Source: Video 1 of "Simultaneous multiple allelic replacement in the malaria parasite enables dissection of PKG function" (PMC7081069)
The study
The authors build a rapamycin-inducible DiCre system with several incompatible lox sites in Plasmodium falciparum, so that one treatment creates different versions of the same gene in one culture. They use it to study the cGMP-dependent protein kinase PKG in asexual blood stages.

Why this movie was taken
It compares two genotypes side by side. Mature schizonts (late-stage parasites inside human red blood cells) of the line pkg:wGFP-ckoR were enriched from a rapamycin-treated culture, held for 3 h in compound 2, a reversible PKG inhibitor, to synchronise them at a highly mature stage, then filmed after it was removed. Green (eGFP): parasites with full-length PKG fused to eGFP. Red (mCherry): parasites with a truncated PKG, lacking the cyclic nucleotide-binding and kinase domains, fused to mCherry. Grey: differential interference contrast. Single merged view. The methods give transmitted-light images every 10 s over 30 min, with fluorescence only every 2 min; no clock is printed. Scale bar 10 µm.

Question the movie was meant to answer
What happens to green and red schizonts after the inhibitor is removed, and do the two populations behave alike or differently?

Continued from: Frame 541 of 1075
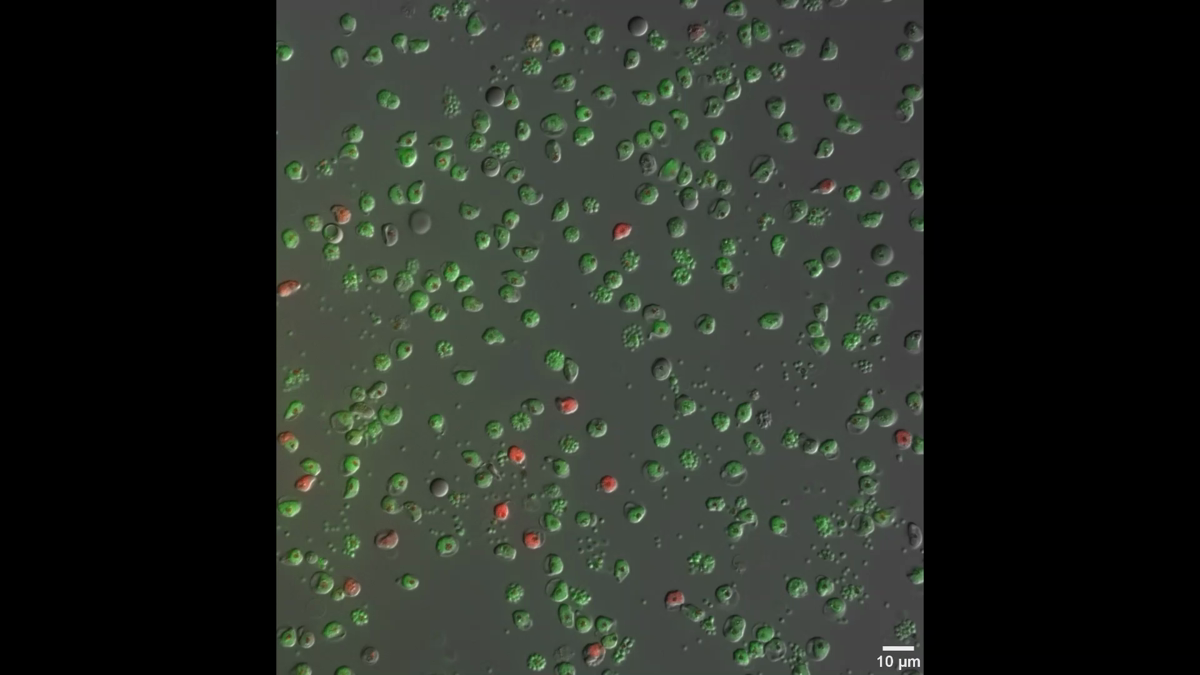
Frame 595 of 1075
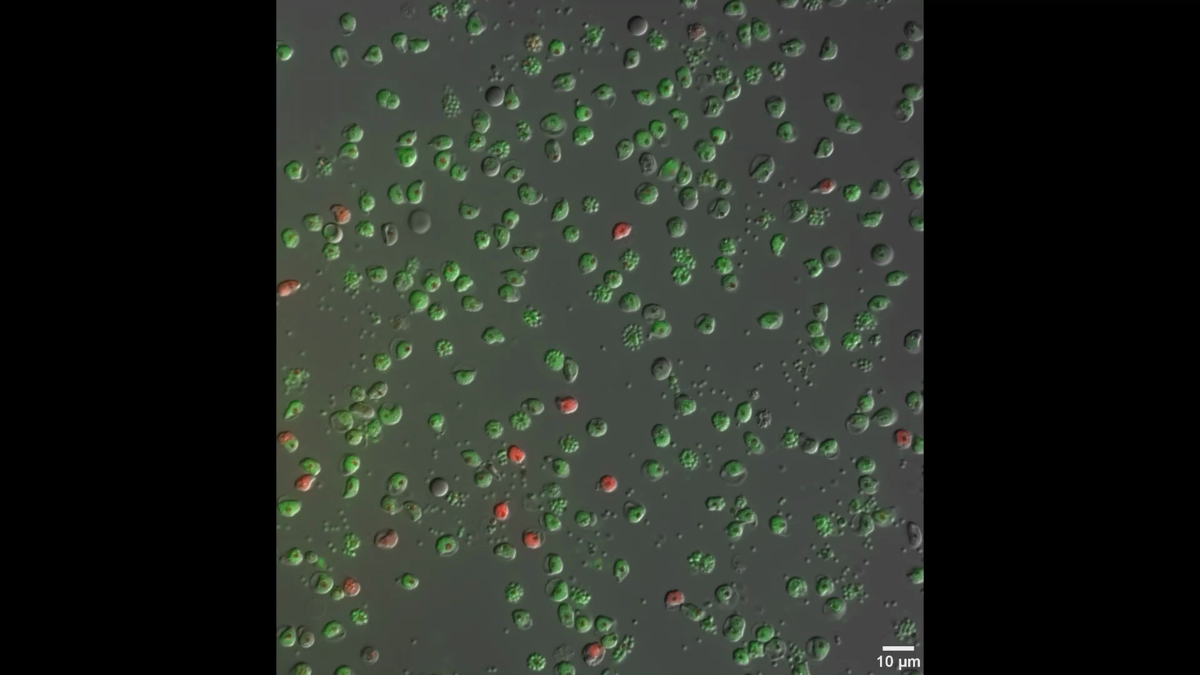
Several more eGFP schizonts are entering egress, with the first membrane step again more common than full release. Left of centre, a rounded schizont rearranged early in the interval into petals around its haemozoin. It kept that form and then loosened slightly at its edge, which fits quick vacuole rupture followed by slower weakening of the host membrane. Two others, one upper left of centre and one near the top right, also changed from smooth bodies to clusters, while one near the top edge opened into a loose, scattering group.

The cluster beside the dim mCherry cell at the top, and another right of centre, spread a little further without a new burst, so their merozoites are probably drifting passively after release. Most older clusters are unchanged.

The clearly mCherry schizonts still neither rearrange nor release. As eGFP cells keep starting the cascade this late, simple delay explains the mCherry block less well, although many smooth eGFP schizonts also remain.

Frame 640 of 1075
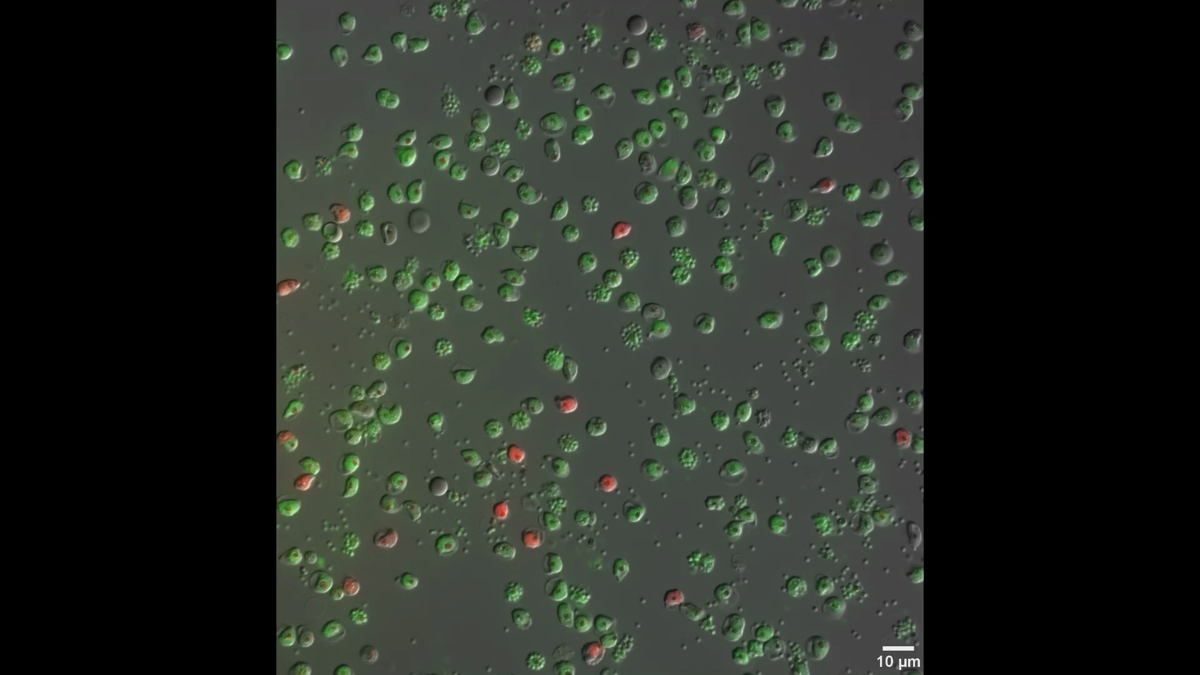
The clearest new event is one eGFP schizont passing through both egress steps within this interval. Left of centre, beside a crescent-shaped neighbour, it starts rounded and becomes knobbly by mid-interval, as the vacuole membrane probably breaks. It then loses its outline and throws merozoites outward, and the patch changes less afterwards. The neighbour it touches stays intact, so mechanical disturbance or released proteases do not trigger a schizont that has not started its own cascade.

Below and to the left, another rounded eGFP schizont rearranges early into petals around its haemozoin and then holds that form, probably waiting for the host membrane to fail. A cluster at the lower right spreads into a looser patch, while most older clusters stay clumped.

The clearly mCherry schizonts show no new clustering or release. One at the lower left has a lumpy outline but was already like that, so it is not evidence of egress. Many smooth eGFP schizonts are still waiting.

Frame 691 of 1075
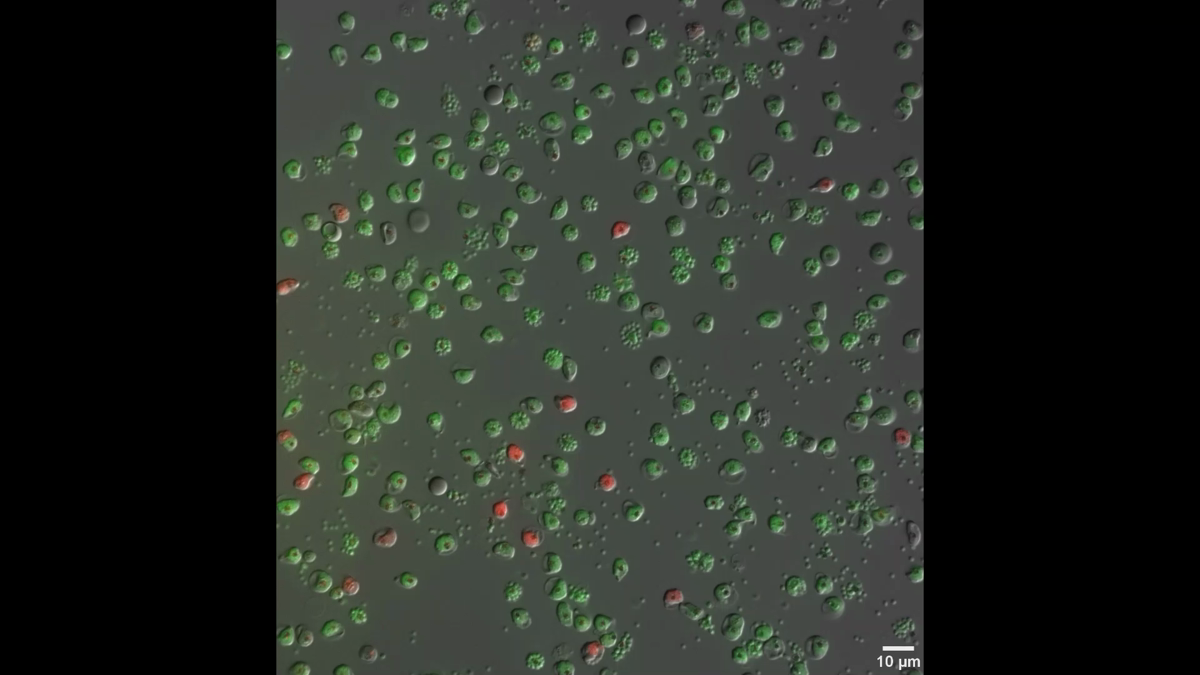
Two more eGFP schizonts enter egress late in this interval. Near the centre, one that had sat rounded beside a long-standing cluster turns abruptly into an open, loosened group of merozoites and shifts sideways, so its vacuole membrane and probably its host membrane failed close together. Left of centre, another in a tight group rearranges into a knobbly cluster, probably through vacuole rupture alone. Its touching neighbours do not open, again favouring timing set within each parasite.

The schizont that burst earlier beside the crescent-shaped neighbour now resolves into separate eGFP-bearing merozoites, and that neighbour remains intact. Merozoites at the upper left and left edge drift further apart without a new burst, consistent with passive spreading once the host membrane has opened.

The clearly mCherry schizonts still do not release merozoites. The lumpy one at the lower left looks more textured, but its parasites have not separated, so this is not evidence of egress. Many smooth eGFP schizonts and long-standing clusters are also unchanged.

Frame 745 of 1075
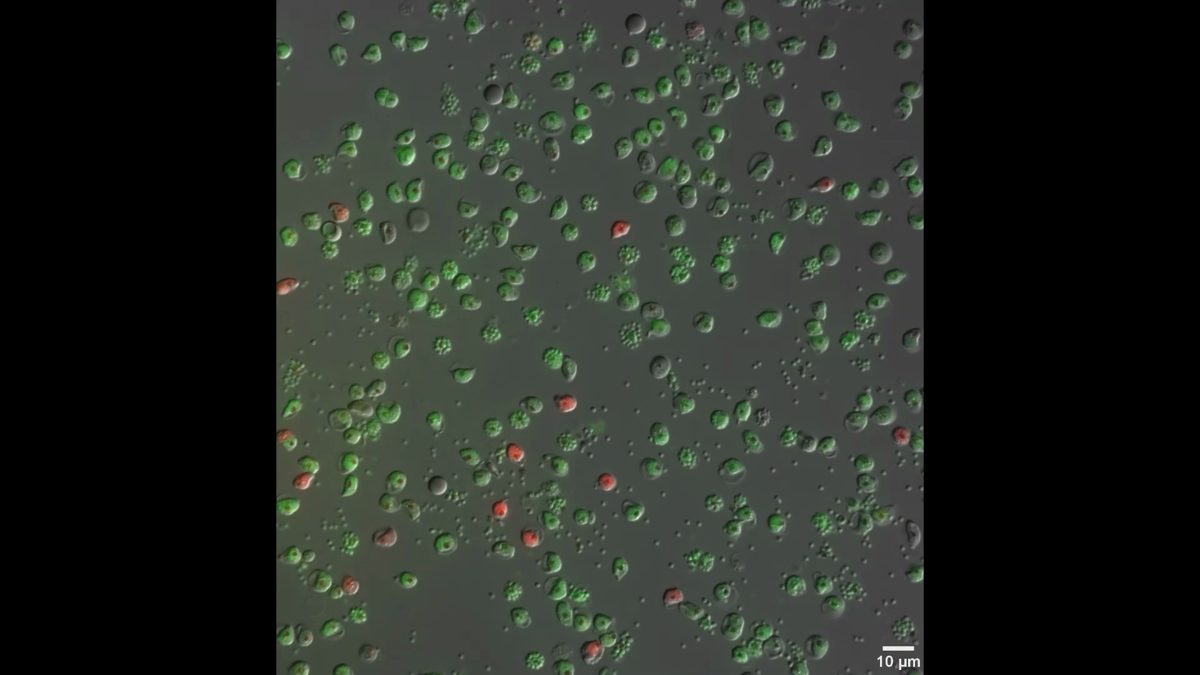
One eGFP schizont near the centre, close to two mCherry schizonts, completes egress at the start of this interval. It goes from rounded with visible haemozoin to scattered merozoites before any lasting cluster can be seen, so its vacuole and host membranes probably failed within moments of each other. The freed merozoites then shift little beside a long-standing cluster that stays together. The eGFP haze at its original position is probably an outdated fluorescence image, not leaked PKG.

Left of centre, an isolated angular schizont keeps its shape until the very end, then abruptly becomes petals around its haemozoin, probably through vacuole rupture with the host membrane still holding. A cluster right of centre also becomes more openly knobbly.

The clearly mCherry schizonts still show no release, including those nearest the new burst. The lumpy one at the lower left now looks rounder, so its earlier texture was not progress toward egress. Many smooth eGFP schizonts remain unchanged too.

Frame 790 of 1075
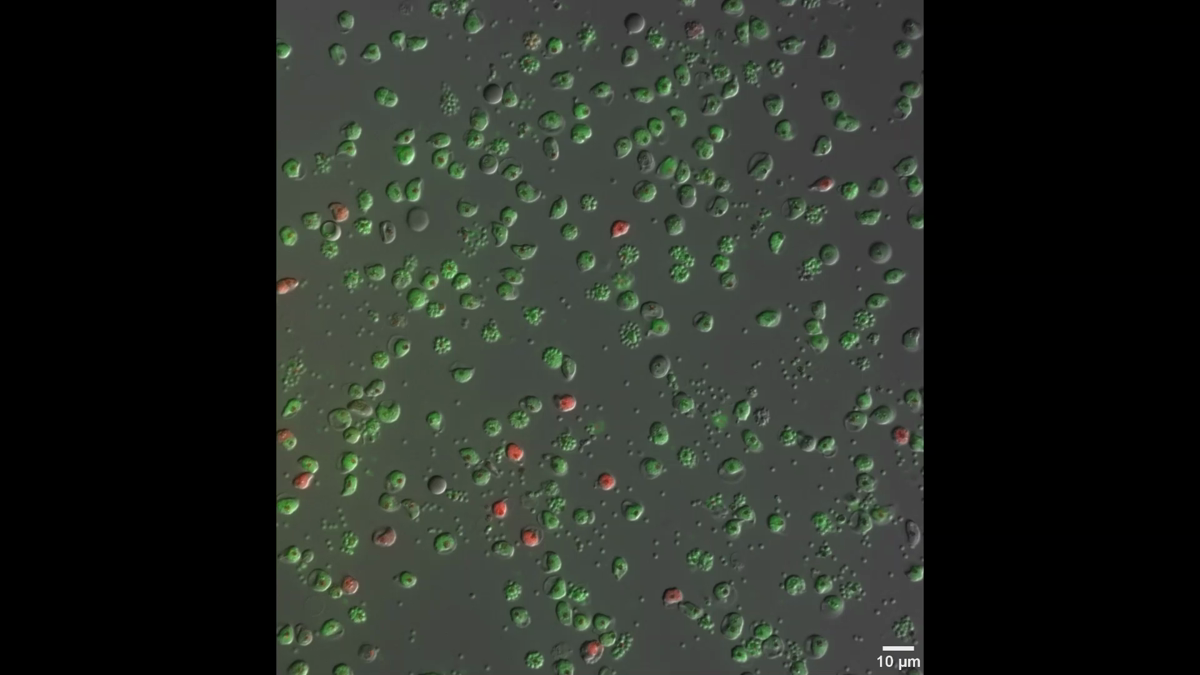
One eGFP schizont right of centre completes egress about halfway through this interval. It is still a rounded, slightly knobbly body when its host membrane gives way, and it throws its merozoites mainly to one side. They keep spreading over the next few frames, so dispersal here is less immediate than in some earlier bursts. The one-sided start fits a local opening in the red cell membrane, although flow or drift could contribute. The eGFP haze left behind is probably the pre-rupture fluorescence image, since the merozoites themselves have moved off. The intact eGFP schizont beside it and the long-standing cluster just beyond do not respond.

Further down, a compact eGFP cluster loosens and begins shedding merozoites, probably as its waiting period ends with host-membrane failure. Merozoites freed earlier near the upper right drift further apart.

The clearly mCherry schizonts again show neither clustering nor release. Many smooth eGFP schizonts and older clusters also remain unchanged.

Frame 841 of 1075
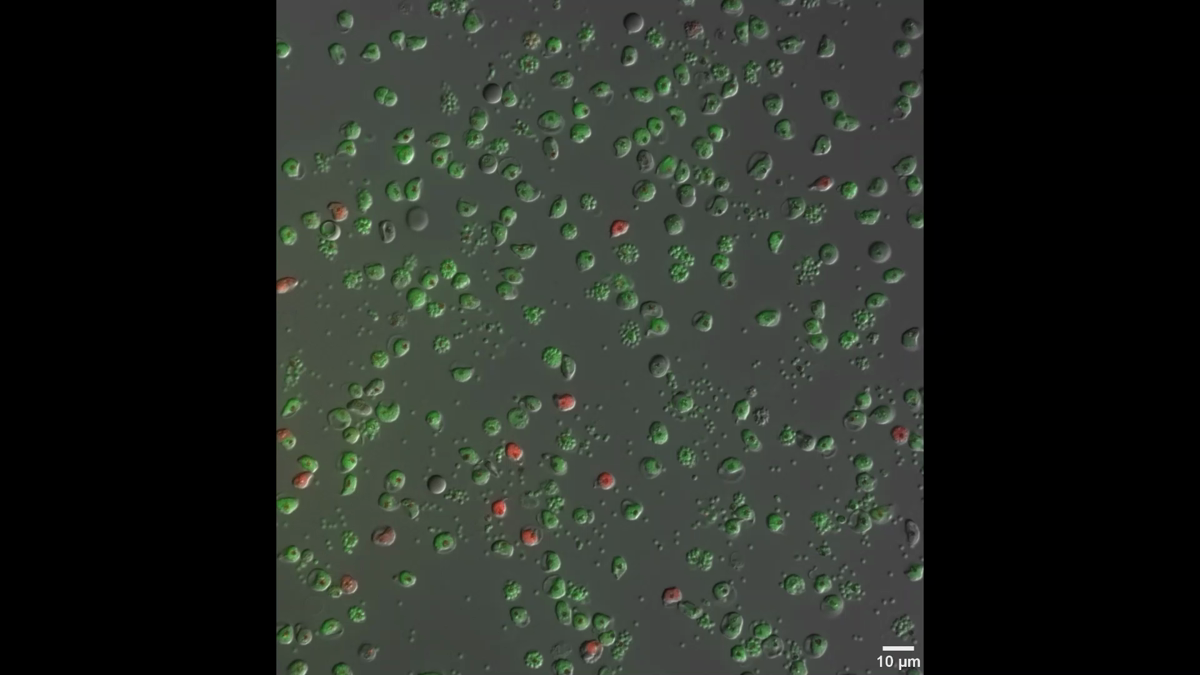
One long-waiting eGFP cluster left of centre completes egress about a third of the way through this interval. Its merozoites first loosen around the haemozoin, then spread into a broad patch and afterwards move little, as expected when the red cell membrane fails suddenly and dispersal is then mostly passive. When the fluorescence refreshes, the residual eGFP haze is replaced by separate eGFP-bearing merozoites. The haze at the burst right of centre also disappears, again favouring an outdated image over leaked PKG.

Between the two groups of mCherry schizonts, an eGFP cluster that had kept its petals for most of the movie abruptly loses them. Within one or two images, its separate merozoites blur into a rounder, granular body that sheds none of them. At the next fluorescence refresh its eGFP is about a third lower. This looks less like the approach to egress than like merozoites deteriorating or leaking inside an unopened host cell, although a focus change could contribute. Right of centre, another cluster broadens into a looser group.

The clearly mCherry schizonts still show neither step, even close to these events. Many smooth eGFP schizonts also remain intact, so full-length PKG permits egress but does not fix its timing.

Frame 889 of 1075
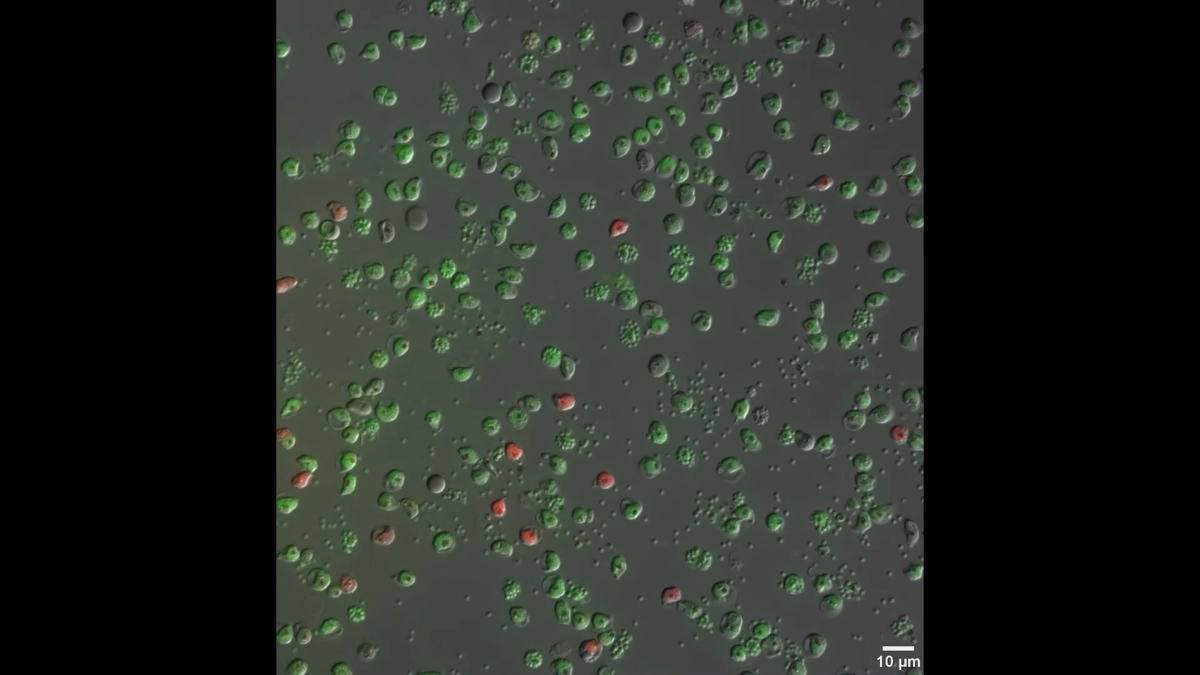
The eGFP population is in a quiet spell: hardly any schizont clearly passes through either membrane step in this interval. The long-standing clusters near the centre, including the open ring of merozoites below the isolated mCherry schizont, keep their arrangement throughout, and the smooth eGFP schizonts beside them stay closed. Near the bottom right, the merozoites lying among a tight group of schizonts come from earlier openings and barely rearrange; the intact cells touching them do not follow.

Merozoites freed earlier left of centre barely shift, which fits passive settling after release. Clusters that persist this long may no longer be waiting for host-membrane failure. Some have perhaps already lost that membrane, with their merozoites still adhering to one another or to the residual body around the haemozoin.

The clearly mCherry schizonts still show neither step. During a lull in eGFP egress, though, their inactivity adds little to the comparison; the evidence rests on the many earlier eGFP ruptures.

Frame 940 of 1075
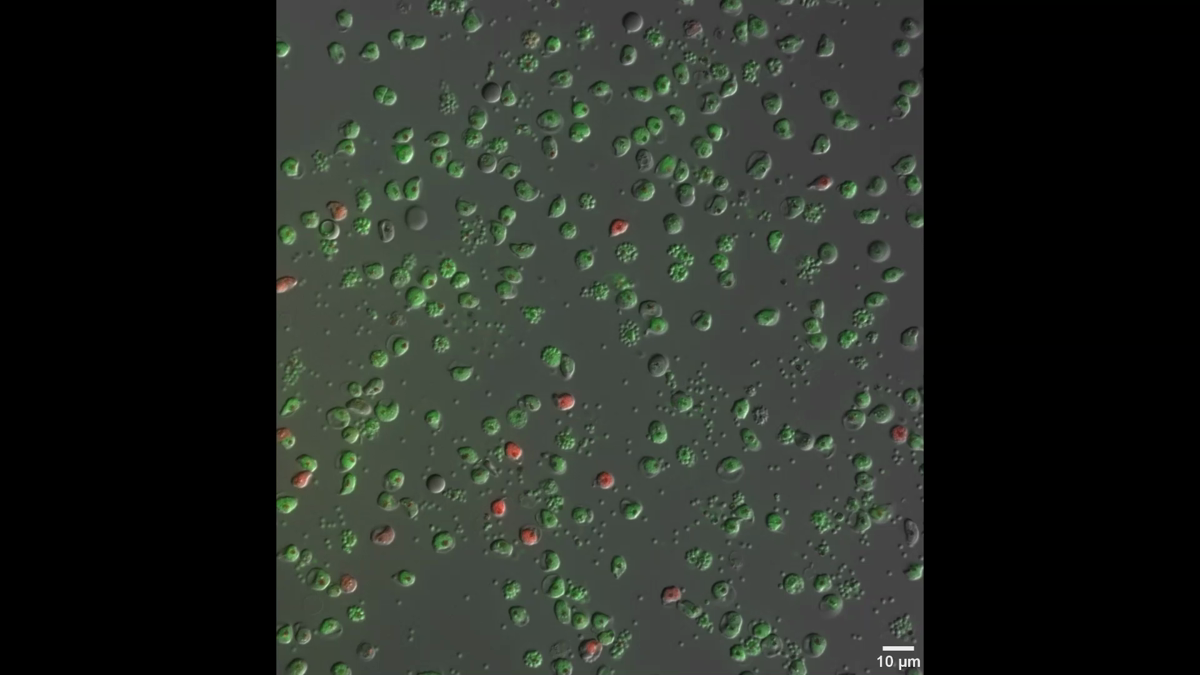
The eGFP population stays in its lull: no schizont can be clearly followed through either membrane step, so the release started by washout has probably slowed. Rounded and angular eGFP schizonts around the isolated mCherry cell near the centre keep their outlines. They have full-length PKG but have not used it to open their host cells, perhaps because they are less mature and have not reached the point where cGMP signalling can start the cascade. The movie cannot tell this from damage or loss of viability.

The petal-like clusters also hold their arrangement, which continues to fit merozoites stuck together or to the residual body, although an intact host membrane is not ruled out. Some freed merozoites right of the upper centre are now sparser, probably through drift or movement out of focus; no invasion is visible.

The clearly mCherry schizonts remain closed, but with eGFP cells also inactive, this interval adds little to the genotype comparison.

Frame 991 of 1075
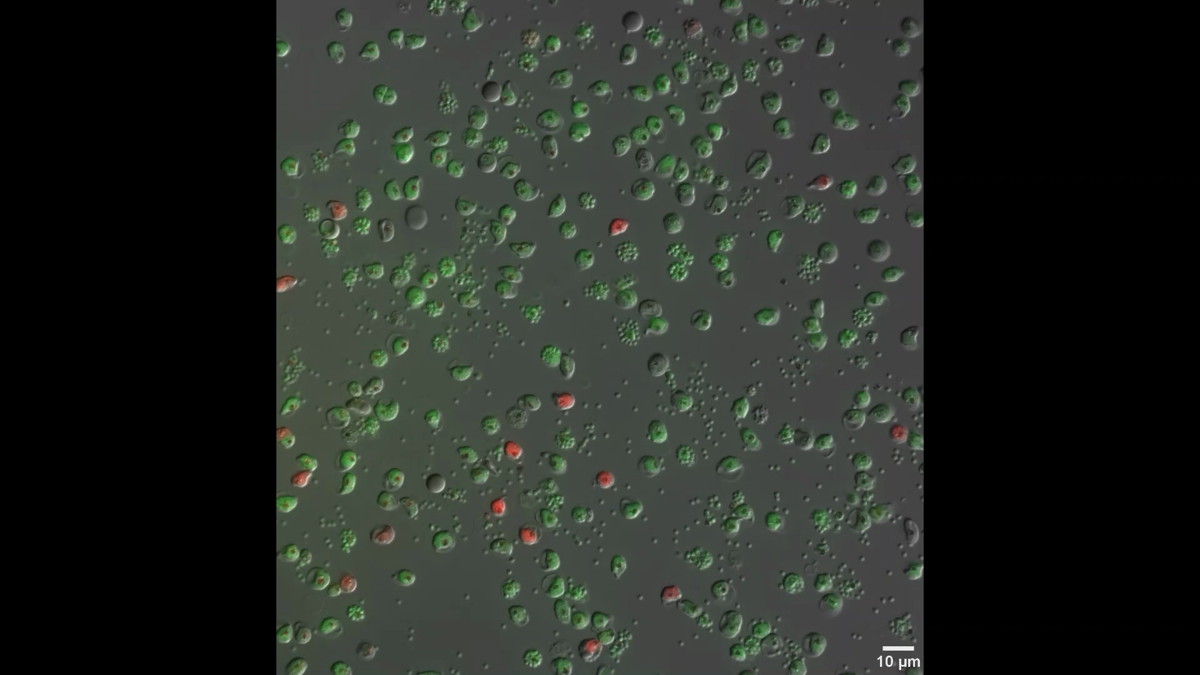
The lull has ended: two eGFP schizonts advance toward egress, so the earlier quiet spell was not the end of the washout response. Near the upper mCherry schizont at the left, a rounded eGFP schizont became petal-like early on and has stayed clustered, probably with only its vacuole membrane broken. In the tight group left of centre, another held its shape until late, turned knobbly and then scattered its merozoites, passing through both steps within a few frames.

A third eGFP cell, in the lower-left group, follows a different course. Between one image and the next, early in the interval, it turns from a dense, smooth body into a pale granular one around its haemozoin. At the next fluorescence refresh its eGFP is mostly gone, and it has scattered no merozoites of its own. The granular former petal cluster left of the nearest mCherry schizont also loses nearly all its eGFP at that refresh, again without release. Both have probably lysed or become leaky, losing PKG fusion protein and cell contents instead of completing egress. Fluorescence is sampled rarely, so the loss need not have been sudden.

The clearly mCherry schizonts remain closed while eGFP neighbours still respond, which again makes simple delay a weaker explanation.

